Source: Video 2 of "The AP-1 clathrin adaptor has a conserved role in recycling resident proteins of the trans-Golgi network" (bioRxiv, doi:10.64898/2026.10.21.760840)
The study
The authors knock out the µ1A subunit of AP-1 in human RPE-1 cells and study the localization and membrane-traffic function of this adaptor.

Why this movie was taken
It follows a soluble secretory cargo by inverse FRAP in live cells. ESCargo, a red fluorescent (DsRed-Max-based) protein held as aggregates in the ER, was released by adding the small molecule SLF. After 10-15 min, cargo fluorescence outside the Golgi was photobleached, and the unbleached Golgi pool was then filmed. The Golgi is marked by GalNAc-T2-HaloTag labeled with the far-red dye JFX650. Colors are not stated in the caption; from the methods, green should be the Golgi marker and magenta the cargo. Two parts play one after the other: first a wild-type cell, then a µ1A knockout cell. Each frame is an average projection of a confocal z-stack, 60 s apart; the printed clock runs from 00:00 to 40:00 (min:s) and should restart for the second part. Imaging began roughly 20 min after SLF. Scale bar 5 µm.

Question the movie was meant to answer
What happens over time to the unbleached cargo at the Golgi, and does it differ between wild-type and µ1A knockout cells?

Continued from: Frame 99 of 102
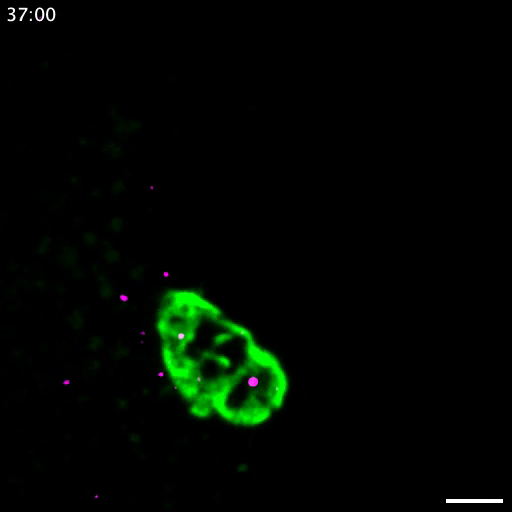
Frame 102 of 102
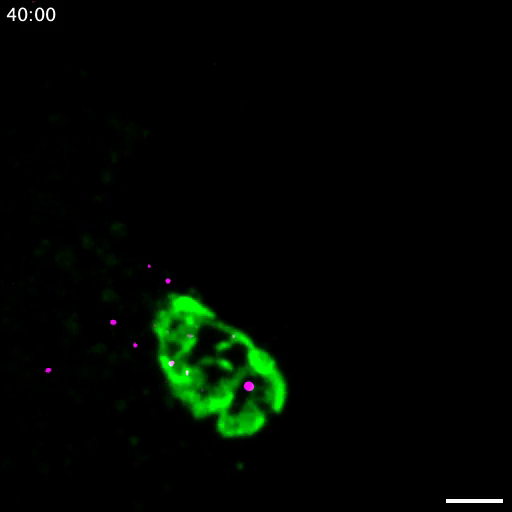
The µ1A knockout Golgi ends its 40 minutes almost cleared of ordinary cargo while keeping GalNAc-T2 in its ribbon, much as the wild type did. AP-1 therefore seems dispensable for bulk export of ESCargo in this cell, though a modest delay cannot be excluded with one cell per genotype and a saturated, separately scaled display. This soluble cargo also says nothing about AP-1's sorting of membrane proteins.

The last cargo is still moving: the bright spot in the upper flank reaches the outer rim at 38:00, and by 40:00 two compact spots lie farther down that flank, either relocated or newly concentrated. A punctum beside the flank is over 1 µm away at 39:00, perhaps a late carrier. Another stays just outside the upper end throughout, so it may be tethered or an endosome.

The sphere persists unchanged, so it remains unexplained. The loop around it reopens by 39:00-40:00, so that closure was only temporary ribbon remodelling.

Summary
SLF dissolves ESCargo aggregates in the ER, sending a synchronised wave of soluble cargo through the Golgi. Because cargo outside the Golgi was bleached, the movie mainly follows the pool already there. At 00:00 in both cells this cargo overlaps GalNAc-T2, the resident enzyme. It then separates from enzyme-rich membrane, visibly by about 04:00 in both, and gathers in enzyme-poor domains, probably TGN. These domains remodel through tubules, networks and compact bodies, while mobile cargo puncta appear in the periphery. Displayed Golgi cargo halves by about 11:00 in both cells and is below about 20% by 20:00. The remainder clears piecemeal, leaving faint traces in wild type by 38:00-40:00 and a few spots plus one large sphere in the knockout. GalNAc-T2 stays throughout at a nearly constant total, even as stacks touch and separate and the ribbon changes shape. Peripheral puncta rise while export is fastest: in wild type they peak at 09:00-12:00 and are few by 20:00, whereas in the knockout they rise later and remain until about 32:00. In both they hold little of the cargo lost from the Golgi, which is consistent with carriers fusing at the plasma membrane, although no fusion was resolved.

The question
The unbleached cargo leaves the Golgi progressively in both cells, with no obvious block without µ1A. Wild-type clearance is shown by frames 11, 33 and 49-51; knockout clearance by frames 62, 69, 82 and 102. The movie therefore answers the question partly: it clearly shows that substantial ESCargo export can proceed without AP-1, but not that the rates are equal. This pair shows no slowing in the knockout by displayed intensity, but its cargo signal is saturated at the start, the two cells may be scaled differently, and there is only one cell per genotype. A modest slowing, which the authors report from many cells, is not excluded. Starting loads cannot be compared, and bleaching and loss from the imaged volume are not corrected for. Sorting of membrane proteins by AP-1 is untested.

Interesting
1. The knockout retains a cargo sphere, about 0.9 µm across, to 40:00 while the ribbon empties. It could be an undissolved aggregate, an endolysosome or an isolated TGN domain. I am confident that it persists, but not what it is or that losing µ1A causes it. Score its frequency in many cells, with LAMP1, TGN46 and ER markers, and in µ1A-rescued cells.

2. Exit domains empty at different times in both cells, so export may be controlled locally, and knockout puncta linger longer in the periphery. I am fairly confident of the asynchrony, less so that each loss is export or that the lingering reflects genotype. Track cargo with a TGN marker at 1-2 s intervals, and image fusion by TIRF.

3. The wild-type Golgi is clustered stacks, whereas the knockout Golgi is a compact ring. In the companion ESCargo and TfR movies, wild-type cells again show separate stacks and two of three knockout cells a more connected ribbon, but the third has clustered stacks, so cell-to-cell variation remains plausible; my confidence is low. Measure ribbon continuity blind in many cells, with µ1A rescue, and test enzyme exchange by GalNAc-T2 FRAP.

